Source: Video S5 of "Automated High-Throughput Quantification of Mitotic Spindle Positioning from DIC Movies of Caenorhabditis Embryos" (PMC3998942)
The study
The authors write an ImageJ macro to follow the two centrosomes (spindle poles) in DIC movies of one-cell nematode embryos, and compare it with manual tracking in several species, strains and RNAi treatments.

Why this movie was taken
It is a raw input movie, without tracking overlay, of a wild-type embryo of Caenorhabditis species 10, strain JU1333 (from India). There is no fluorescent marker: contrast is DIC only. The cytoplasm is filled with refringent yolk granules; nuclei, spindle and centrosomes lack granules and appear as smoother areas. Single panel, anterior pole to the left. Methods: embryo on an agarose pad, 100x objective, 23 °C unless otherwise stated, one image every 0.5 s, 0.129 µm per pixel at acquisition; whether this file keeps that pixel size is not stated. Printed clock runs from 0 to 847 s; many of the file's frames are repeats. No scale bar is visible in the first and last frames.

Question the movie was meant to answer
Where are the two centrosomes over time in this embryo, and can their positions be followed from DIC contrast alone?

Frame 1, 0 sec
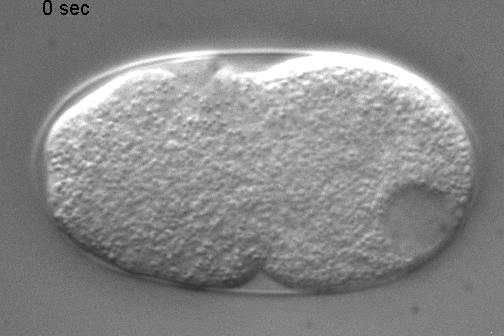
This is a one-cell nematode embryo shortly after fertilisation, sealed in its eggshell and packed with yolk granules. In the related *C. elegans*, sperm bring in the centrosomes and mark the posterior. Actomyosin then flows toward the anterior, PAR proteins divide the cortex into two domains, and the maternal pronucleus travels along microtubules to meet the paternal one. The joined pronuclei and their two centrosomes centre and rotate onto the long axis. During mitosis, cortical dynein pulls harder on the posterior pole, shifting the spindle off-centre so that the first division is unequal. The recording asks where the two centrosomes go in this wild-type species, and whether granule-free areas alone are enough to follow them.

The zygote is now polarising, before the pronuclei meet. Its cortex is contracting into a pseudocleavage furrow, which pinches the cell on both sides near mid-length while the cytoplasm stays continuous, and no spindle is present, so this is not cytokinesis. A large, smooth pronucleus lies against the posterior cortex, off the long axis; its position suggests it is the paternal one, already swollen. The maternal pronucleus is not distinguishable, probably because it is outside the focal plane. Neither centrosome can be resolved yet, though both probably sit beside the paternal pronucleus.

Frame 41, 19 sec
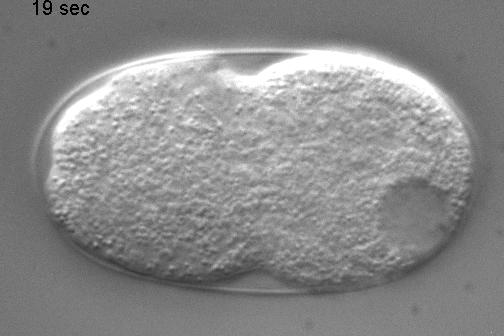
The pseudocleavage furrow is starting to relax on one flank, while the anterior cortex keeps contracting. The sharp cleft next to the paternal pronucleus's side opens into a wide, shallow dent over these 19 s, whereas the opposite indentation persists and becomes smoother and slightly deeper. The furrow's two sides are therefore not releasing together, probably because actomyosin tension is distributed unevenly around the cortex. The anterior cortex also changes shape: one bulge flattens, and a small dent forms at the pole as the membrane draws away from the eggshell. In *C. elegans*, such ruffling reflects local contractions of the myosin-rich anterior cortex.

The paternal pronucleus stays where it was, within about half a micrometre, although more granules now lie between it and the nearby cortex. Cytoplasmic flow could bring them in without moving the pronucleus, so its migration has not begun. The maternal pronucleus and the centrosomes still cannot be identified.

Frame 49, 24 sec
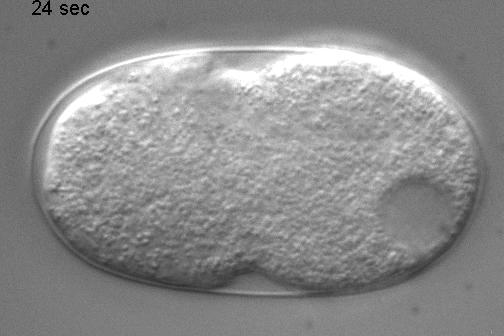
The zygote is still in pseudocleavage, and neither its cortex nor its pronucleus makes a clear move in these 5 s. Cell shape barely changes up to 22 s. The differences at 24 s come with an abrupt refocus that sharpens the eggshell and pronuclear edge together, so they mostly show another depth of the same cell rather than sudden contraction.

At this depth, the furrow still indents both flanks, and the cleft on the pronucleus's side looks narrower than in the previous plane. The gradual opening of that cleft took place before the jump in focus, so it still stands as a real relaxation; the new depth shows that it is not equally advanced all around the cell, and actomyosin tension is probably still holding both sides in.

The paternal pronucleus keeps its place near the posterior cortex, round, granule-free and sharply bounded, consistent with an intact nuclear envelope. Sustained migration is not yet evident. The maternal pronucleus and centrosomes remain unidentifiable.

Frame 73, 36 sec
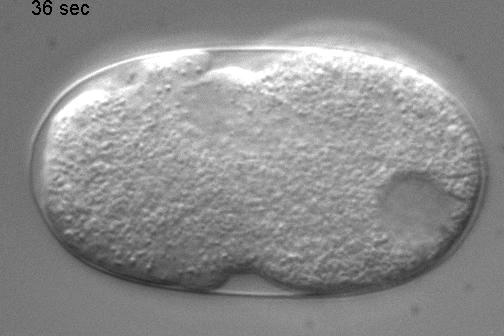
The zygote's pseudocleavage furrow is being reshaped while the anterior cortex keeps contracting. On the paternal pronucleus's side, the narrow cleft broadens into a flat-floored notch with a rounded anterior lip, without becoming clearly shallower, so tension is spreading or shifting rather than simply releasing. On the opposite flank, the anterior cortex separates into lobes with a dent between them, consistent with patchy actomyosin contraction.

The paternal pronucleus loses its round outline. From about 30 s its posterior edge becomes less even, and by 36 s it draws to a point toward the posterior cortex, where nearby granules line up in faint streaks. Astral microtubules from a centrosome there are probably organising the granules and pulling on the envelope, but no centrosome is distinct and focus is drifting. Net migration remains small.

A smoother patch also becomes clearer beneath the opposite furrow. It may be the maternal pronucleus entering focus, but its border is too vague to confirm this.

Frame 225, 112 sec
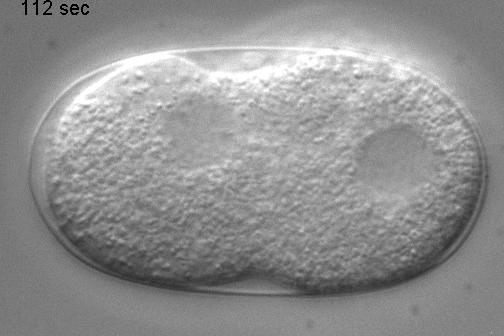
The paternal pronucleus has left the posterior cortex and is now clearly migrating, which the earlier frames did not establish. It first moves mostly sideways, crossing the long axis by about 60 s and reaching some 2–3 µm beyond it between about 84 and 105 s, then comes part of the way back by 112 s, while drifting gradually anteriorly. Granules fill in behind it. Its point is gone and its outline is round again, so the 36 s distortion was temporary. Astral microtubules, through pushing or dynein pulling, probably drive this movement, although cytoplasmic streaming could contribute. No centrosome is distinct.

The smooth patch in the anterior half persists and ends up deeper in the cytoplasm, as a rounder granule-poor area. It is now probably the maternal pronucleus, still well separated from its partner and with a blurred border.

The pseudocleavage furrow relaxes unevenly: the notch on the paternal pronucleus's original side narrows, then becomes shallow, while the opposite indentation remains broad and deep. The anterior lobes merge into a smoother contour, suggesting that patchy cortical contraction is subsiding there.

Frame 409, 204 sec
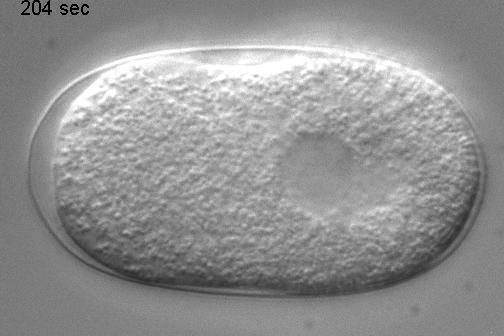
The maternal pronucleus has run to its partner, confirming that the anterior smooth patch was the maternal pronucleus. It covers about a quarter of the egg's length between 112 and 142 s, sharpening as it comes into focus and meeting the paternal pronucleus in the posterior half. The paternal one moves much less, as expected if dynein carries the maternal pronucleus along microtubules toward the paternal centrosomes.

The pronuclei then flatten against each other, with a seam still visible at 157 s. From 174 to 204 s the pair moves more slowly toward the cell centre, consistent with centration by astral microtubules. By 204 s the leading pronucleus is still sharply bounded but the trailing one has blurred, probably because the pair is tilting out of focus; envelope breakdown is less likely. In *C. elegans* the centrosomes flank this junction, but neither is distinct here.

Pseudocleavage is ending: one furrow has disappeared and the other is a shallow dent. The anterior cortex has pulled farther from the eggshell, suggesting lasting anterior tension.

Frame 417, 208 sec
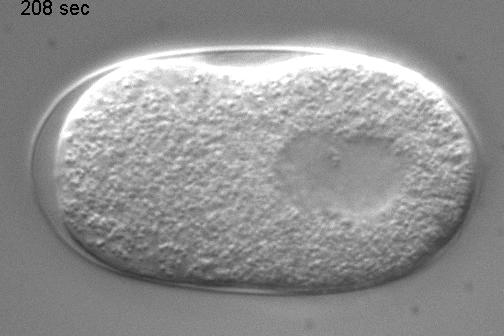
The joined pronuclei are intact and still paired in the posterior half, and the zygote makes no clear move in these 4 s. Between 205 and 207 s the whole view changes at once, from the granule texture to the eggshell edge, so this is a refocus to another depth.

At this depth the trailing pronucleus, probably the paternal one, is the sharply bounded one, while its partner is softer. This supports the earlier reading of a tilted pair and makes envelope breakdown at 204 s unlikely. A few granules sit between the two, probably cytoplasm caught where their curved envelopes meet. Granules behind the pair line up in streaks running toward the posterior cortex, consistent with astral microtubules, but neither centrosome is distinct.

The remaining furrow is more deeply indented here than at the previous depth, so I overstated how far it had relaxed; cortical tension probably persists on that side. The opposite flank stays smooth.

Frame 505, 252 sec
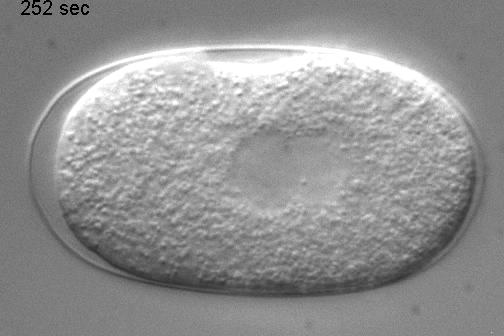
The joined pronuclei are centring. Over 44 s the pair travels anteriorly by a little over a tenth of the egg's length, at a fairly steady 0.15 µm/s or so until about 249 s, and its leading side slows only in the last few seconds. It is still a little posterior to mid-cell at 252 s. Granules close in behind it. In *C. elegans*, dynein pulling on microtubules anchored throughout the cytoplasm is thought to drive this: longer asters on the anterior side pull harder, and the forces even out near the centre, so a slowing is expected there, though this one is too brief to interpret yet.

The pronuclei press together more closely, as the granule cluster between them dwindles to a few specks. The leading pronucleus now looks larger and the trailing one smaller and softer-edged, reversing the 208 s view. The pair has probably tilted in depth, perhaps as it begins to rotate, but focus drift could contribute. Envelope breakdown is not evident.

Neither centrosome is distinct, so rotation cannot be measured. The one-sided furrow persists, with little net change in depth, suggesting that local cortical tension continues.

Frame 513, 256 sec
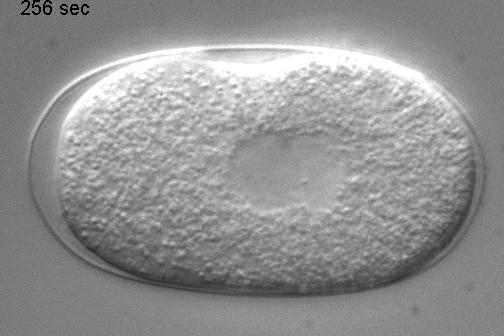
The joined pronuclei have nearly paused just posterior to mid-cell, which fits the slowing of centration already seen. The two specks along their junction hold almost the same positions over these 4 s, and the line between them does not clearly turn, so neither further advance nor in-plane rotation is evident. Forces on the asters may be close to balance, but the interval is too short to show that centration has finished.

The pair's shared outline looks slightly smoother and more evenly oval, though a small change in focal depth could explain this. The pronuclear area stays free of yolk granules and its border remains visible, so there is no sign of envelope breakdown.

Granules posterior to the pair form oblique streaks toward the cortex on the furrow's side, probably aligned along astral microtubules. Neither centrosome is distinct. The one-sided furrow persists; its slightly gentler anterior shoulder is too small a change to establish relaxation.

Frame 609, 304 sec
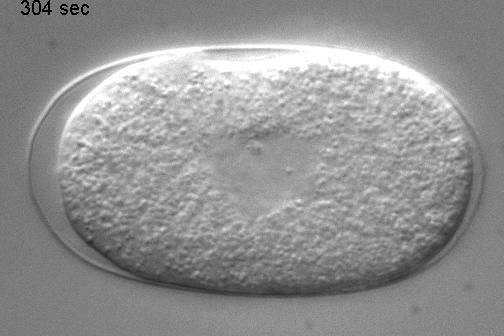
The joined pronuclei are finishing centration and appear to be rotating. The pair drifts anteriorly by about 4–5% of the egg's length and is close to mid-cell by 304 s, so the near-pause at 256 s was not the end of the movement. The two specks near the junction can be followed throughout, and the line between them turns gradually by roughly 30°, toward the long axis. In *C. elegans*, dynein pulling on astral microtubules brings the centrosome axis onto the long axis at this stage. The specks are only indirect markers, though, and could shift within the pair or with tilt.

The pair's smooth oval becomes angular, tapering toward the flank opposite the furrow, and its anterior border softens. Microtubules may be deforming the envelopes, or breakdown may be approaching, but changing focus prevents a firm call. Granules briefly align between the pair and the anterior cortex around 280 s, probably along astral microtubules; neither centrosome is distinct.

The remaining furrow becomes somewhat shallower, suggesting that cortical tension there is easing.

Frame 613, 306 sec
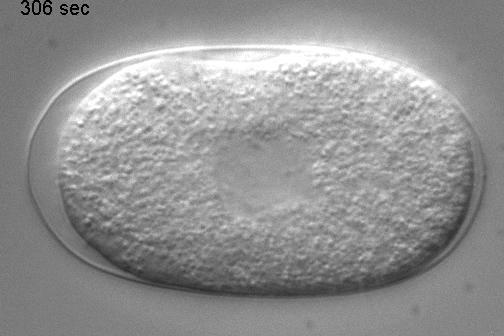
The joined pronuclei stay close to mid-cell, and the zygote makes no clear move in these 2 s. Granule texture, cell edge and eggshell all change together, which points to a refocus to another depth rather than a sudden rearrangement of the cytoplasm.

At this depth the pair is a compact, granule-free area, blunter than at 304 s, with granules abutting its posterior side and only a weak point left toward the flank opposite the furrow. The angular taper I described was therefore at least partly a matter of focal plane, which weakens it as evidence that microtubules were deforming the envelopes. No seam is visible between the pronuclei, but blur could hide it, so envelope breakdown can be neither confirmed nor excluded.

The two specks used to judge rotation can no longer be identified, so continued turning cannot be tested here. Neither centrosome is distinct. The remaining furrow is still a shallow dent; its slightly different depth probably reflects the new plane.

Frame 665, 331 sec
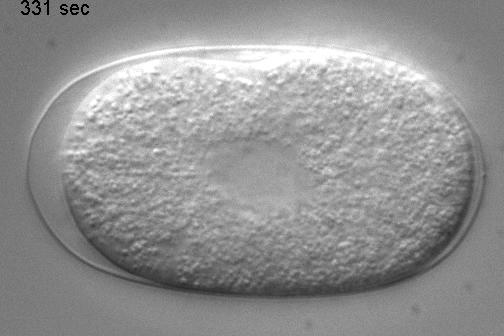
The joined pronuclei hold near mid-cell while the zygote probably builds astral arrays along its long axis. Granules anterior to the pair line up more clearly, some in streaks running straight toward the anterior pole and others fanning obliquely toward the cortex, most clearly at about 324 s. Such a fan suggests astral microtubules radiating from a centrosome near the pair's anterior end, as expected if the centrosome axis is turning onto the long axis, but neither centrosome is distinct.

The granule-free area does not lengthen along the egg's axis in this interval. Its point toward the flank opposite the furrow is back at 307 s and still recognisable at about 318 s before it flattens, so the change of plane at 306 s does not by itself explain that shape, and microtubules may be deforming the envelopes. The pair's border softens and no seam is visible. Envelope breakdown may be approaching, but the area remains free of granules and no spindle can be recognised.

The one-sided furrow becomes narrower and slightly sharper rather than continuing to flatten, and the anterior cortex draws a little farther from the eggshell. Cortical tension therefore probably persists, weakening my 304 s suggestion that it was easing.

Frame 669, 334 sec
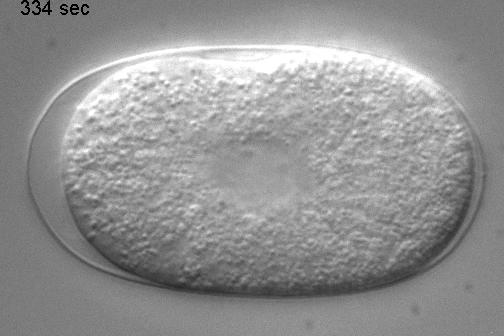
The joined pronuclei stay near mid-cell, and the zygote makes no clear move in these 3 s. Granules shuffle across the cytoplasm at about their usual pace while the cell outline barely changes, so there is neither a burst of streaming nor a sudden rearrangement.

The granules add some evidence about the asters. Those anterior to the pair still form streaks running toward the anterior pole, and fainter streaks along the long axis now show posterior to it as well. Alignment on both sides is what two asters at opposite ends of the pair would produce, so it modestly supports a centrosome axis close to the long axis. Neither centrosome is distinct, however.

The granule-free area has a slightly vaguer edge but keeps about the same size. Envelope breakdown cannot be judged from this blur, and no spindle is recognisable. The one-sided furrow persists, with no clear change in cortical tension.

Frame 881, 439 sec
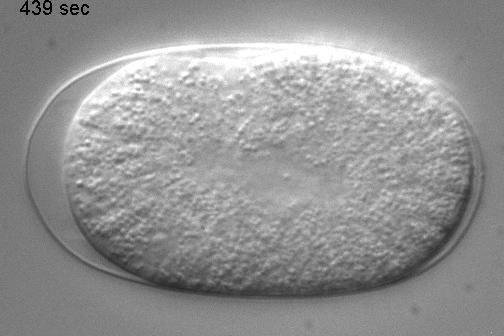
The zygote has probably entered mitosis and is assembling its spindle along the long axis. At 351 s the pronuclear area still tapers toward the flank opposite the furrow. That bulge then shrinks while the granule-free area draws out along the axis, from about 13 µm long at 346 s to 19 µm by 388 s, and from about 387 s it is a long, narrow lens with pointed ends, reaching roughly 40% of the cell's length and tilted slightly off the axis. The pronuclear outline does not return, so the envelopes have probably broken down, with a spindle and its asters excluding granules; the moment of breakdown cannot be fixed.

Granules fan out beyond both ends, consistent with asters there. The two tapered ends are therefore the best estimate of centrosome positions so far, although their edges are diffuse and no metaphase plate is visible. The posterior end shifts sideways by about 1 µm after 387 s, which could be early rocking but is close to what a diffuse edge can resolve. The lens stays near mid-cell, with no clear posterior shift of the whole structure. The one-sided furrow remains a shallow dent.

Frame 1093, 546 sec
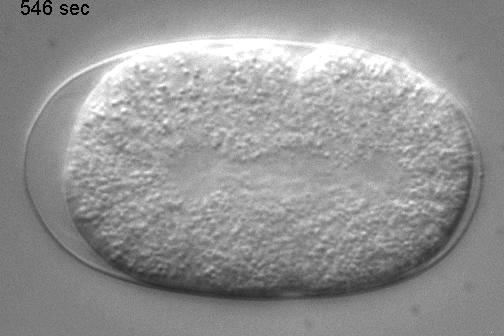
The zygote has gone through anaphase with a rocking spindle and has begun cytokinesis. The granule-free lens becomes a dumbbell, with a broad smooth area at each end and a narrower band between, confirming the spindle inferred at 439 s. The poles separate from about 15 to 24 µm, nearly half the cell's length, fastest between about 465 and 515 s. The posterior pole does most of the travelling, about 7 µm against 2 µm for the anterior one, ending roughly 78% and 30% of the way from the anterior cortex. The spindle midpoint therefore moves posteriorly by 2–3 µm, mainly after about 480 s, which fits stronger posterior pulling by cortical dynein, as in *C. elegans*. Chromosomes cannot be distinguished, so anaphase onset cannot be timed.

Both poles also swing across the long axis, repeating about every 20–35 s. The largest swing carries the posterior pole some 3–4 µm sideways between 500 and 512 s and back by 527 s, with the anterior pole swinging by about 3 µm between 508 and 523 s. In *C. elegans*, such rocking comes from cortical forces pulling on astral microtubules, and this strain is reported to oscillate for unusually long [PMC5794175].

The old pseudocleavage dent flattens by about 493 s. A shallow dent then appears on that flank by about 511 s, farther posterior and over the spindle's middle; it is a sharp notch by 528 s and deeper by 546 s. This is probably the cytokinetic furrow, with spindle signals directing actomyosin contraction there. It is ingressing from one side; the opposite flank remains smooth.

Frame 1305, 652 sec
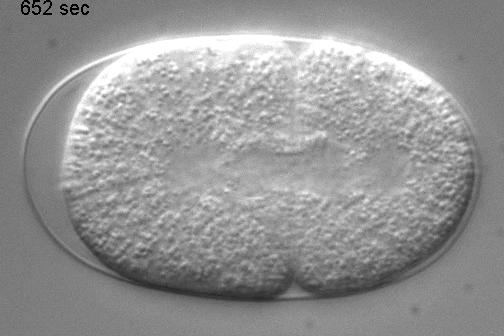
The zygote is dividing in two, with its cytokinetic furrow still closing unevenly. From the first-notched flank, a thin partition lengthens inward and reaches the edge of the spindle midzone by about 616–634 s, roughly a third of the cell's width deep. Its outer notch narrows as the daughter membranes probably come together. The opposite flank begins to furrow from about 547 s, some 35 s behind, and by 652 s its cleft is only about a tenth of the width deep. The contractile ring is therefore closing off-centre; in *C. elegans* zygotes, one edge of the ring also ingresses before the other [PMC12013513].

A curved edge thickens where the deep furrow meets the midzone, probably its tip pressing on the central spindle. A smooth, granule-free bridge still joins the two halves.

The spindle poles, still best marked by diffuse smooth areas, remain near 30% and 78% of cell length; they separate by only another 1 µm or so, so elongation has nearly stopped. Their sideways swings shrink to little more than 1 µm and are hardly detectable after about 600 s, as expected if cortical pulling weakens. The furrow lies at about 56%, foreshadowing a larger anterior daughter. Granule streaks radiating toward the anterior cortex suggest long astral microtubules there. No reforming nucleus is clear.

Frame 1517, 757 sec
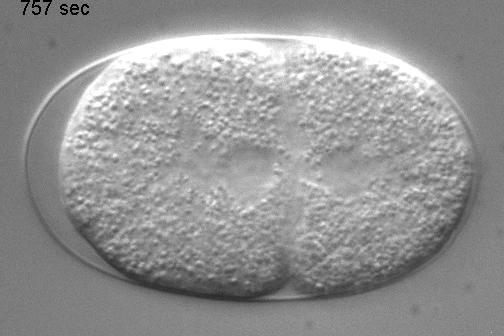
The embryo is completing its first division while each daughter rebuilds a nucleus. The deep partition crosses the midzone between about 669 and 687 s, and the curved edge at its tip disappears, consistent with the contractile ring squeezing the central spindle. A line also extends inward from the second flank's cleft to meet it, so by about 690–705 s a narrow, granule-poor boundary runs from flank to flank, although that outer cleft stays shallow. Cytokinesis is probably nearly complete, but DIC cannot show whether the midbody has been cut. The boundary lies at about 56% of cell length, giving the larger anterior daughter expected.

A smooth area becomes distinct on each side of the boundary from about 669 s, and the two move apart, from roughly 9 to 13 µm between centres by 757 s. By 741–757 s the anterior one is rounded and sharply edged, probably a swelling nucleus with a new envelope; the posterior one is vaguer, perhaps because of focus. Both lie inside the old spindle poles, as expected for decondensing chromosomes. A diffuse smooth patch near 30% of cell length still marks the probable anterior centrosome region; the posterior one has become hard to place.

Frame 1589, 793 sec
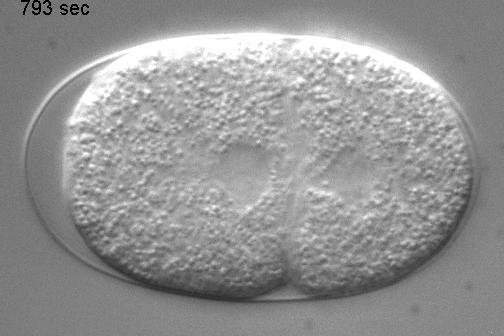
The two daughters are rebuilding their nuclei on either side of a maturing cell boundary. The anterior nucleus stays beside the boundary and by 793 s is a more uniform, granule-free area with a clearer edge, consistent with decondensing chromosomes inside a new envelope. Focus varies over these 36 s, so swelling cannot be measured. The posterior nucleus is softer, but one margin has become easier to see.

Between the nuclei, a thin membrane line now bows slightly toward the posterior daughter, replacing the vaguer granule-poor band. The second flank's cleft looks deeper at 781–787 s but not at 793 s, probably because of focal plane, so further ingression there is not established.

The anterior daughter's polar cortex flattens from about 775 s and draws farther from the eggshell while its shoulder rounds, probably through cortical tension. Granules now obscure the smooth patch near 30% of cell length, leaving neither old centrosome region reliably traceable by DIC.

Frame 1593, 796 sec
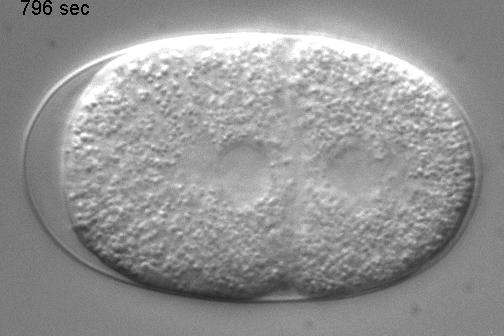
The two daughters continue rebuilding their nuclei, but neither makes a clear move in these 3 s. Granules, cell boundary and cortex all change together by 795 s, so this is mainly a refocus. At this depth, both nuclei are rounded and granule-free, each with a visible rim along part of its edge. The posterior one is much clearer than before, so its earlier vagueness was largely a focus effect and both nuclei have probably regained envelopes.

A smooth patch also reappears beside the anterior nucleus, on its side facing the anterior pole, roughly 30–35% of the way along the cell. I was therefore too quick to call that centrosome region untraceable at 793 s. A fainter granule-poor area on the outer side of the posterior nucleus may mark its counterpart, though neither centrosome is distinct.

The anterior cortex looks rounder, the boundary line blurrier and the deep furrow's outer notch shallower, but these changes with depth do not show relaxing tension or furrow regression.

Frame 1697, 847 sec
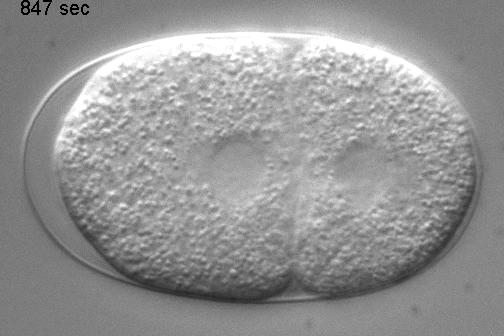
The two daughters are settling into a two-cell embryo with interphase-like nuclei. Both nuclei stay rounded and granule-free, and each drifts about 2% of the egg's length away from the shared boundary. Microtubules probably carry or centre them within their cells, although depth changes could exaggerate so small a shift and prevent a firm reading of swelling.

The anterior daughter's pole changes shape more clearly: from about 822 s its broad dome becomes a blunt cone, with straighter flanks and a tip advancing toward the eggshell, partly reversing the withdrawal noted at 793 s. Uneven cortical contraction probably squeezes cytoplasm into the tip.

The deep furrow's notch sharpens again, and a small V-shaped cleft marks the second flank, so the division holds, though DIC cannot show whether the midbody has been cut.

The smooth patch beside the anterior nucleus fades into it and the posterior counterpart stays uncertain. In this recording, DIC located the spindle poles best from mitosis to early cytokinesis, as diffuse areas rather than distinct centrosomes.

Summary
The zygote used its cortex to polarise and its microtubules to position the spindle, then divided unequally. At 0 s, pseudocleavage indented both flanks while the paternal pronucleus lay near the posterior cortex. The paternal pronucleus moved inward and across the long axis from about 36 s. Its maternal partner crossed a quarter of the egg to meet it by 142 s, probably carried by dynein along microtubules. The joined pair reached near mid-cell by about 304 s and probably rotated. From about 350 to 390 s it drew out into a long granule-free lens, probably a spindle assembled after envelope breakdown. From 439 to 546 s the poles separated from about 15 to 24 µm and rocked across the axis by up to 3–4 µm, while the spindle midpoint moved posteriorly, as expected if cortical dynein pulls harder on the posterior pole, known from *C. elegans*. A one-sided furrow was sharp by 528 s, followed by a second from about 547 s, and a boundary spanned the cell by 705 s, at 56% of its length. Both daughters had rounded nuclei by 796 s, the anterior cell being larger.

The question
Yes for mitosis, no before it. DIC did not resolve either centrosome before mitosis. Granule streaks, clearest at 324–334 s, suggested asters at both ends of the pronuclear pair but did not fix positions. From about 387 s the tapered ends of the lens gave approximate positions. From 439 to 649 s the authors' macro followed both smooth ends in this same embryo (output Video S6), and over the interval compared, from about 480 to 600 s, the smoothest spots in the raw movie move with its tracks. The anterior pole ended near 30% and the posterior near 78% of cell length from the anterior cortex. Afterwards, the anterior area was intermittently visible and the posterior one uncertain. DIC contrast is therefore enough to follow elongation, posterior displacement and rocking, but the smooth areas are wider than a centrosome and there is no label here to test accuracy.

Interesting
1. One pseudocleavage dent lasted until about 493 s, long after pronuclear meeting, and cytokinesis began on that flank, but farther posterior. Residual cortical myosin might bias closure. The sequence is clear, the link speculative. Score many embryos with labelled myosin, and test whether altering pseudocleavage changes the leading flank.

2. The anterior cortex withdrew from the eggshell mostly before about 330 s, stayed apart through division, then its pole partly re-advanced as a blunt cone by 847 s; the posterior cortex stayed close to the shell. Polarised tension could cause this, as could osmotic or mounting effects. The shape change is clear, the cause uncertain. Laser-cut the anterior cortex to measure tension, and vary osmolarity and mounting.

3. The spindle midpoint stayed near mid-cell until about 480 s, then moved 2–3 µm posteriorly, whereas large rocking was already under way by about 466 s and faded by about 600 s. Rocking in this strain is reported to last unusually long, 369 s on average [PMC5794175], so it may start before anaphase, separately from displacement. Confidence is moderate for the tracks and low for the stage, because chromosomes are invisible. Image labelled tubulin and histone together, then cut the spindle at successive stages to compare pole forces.

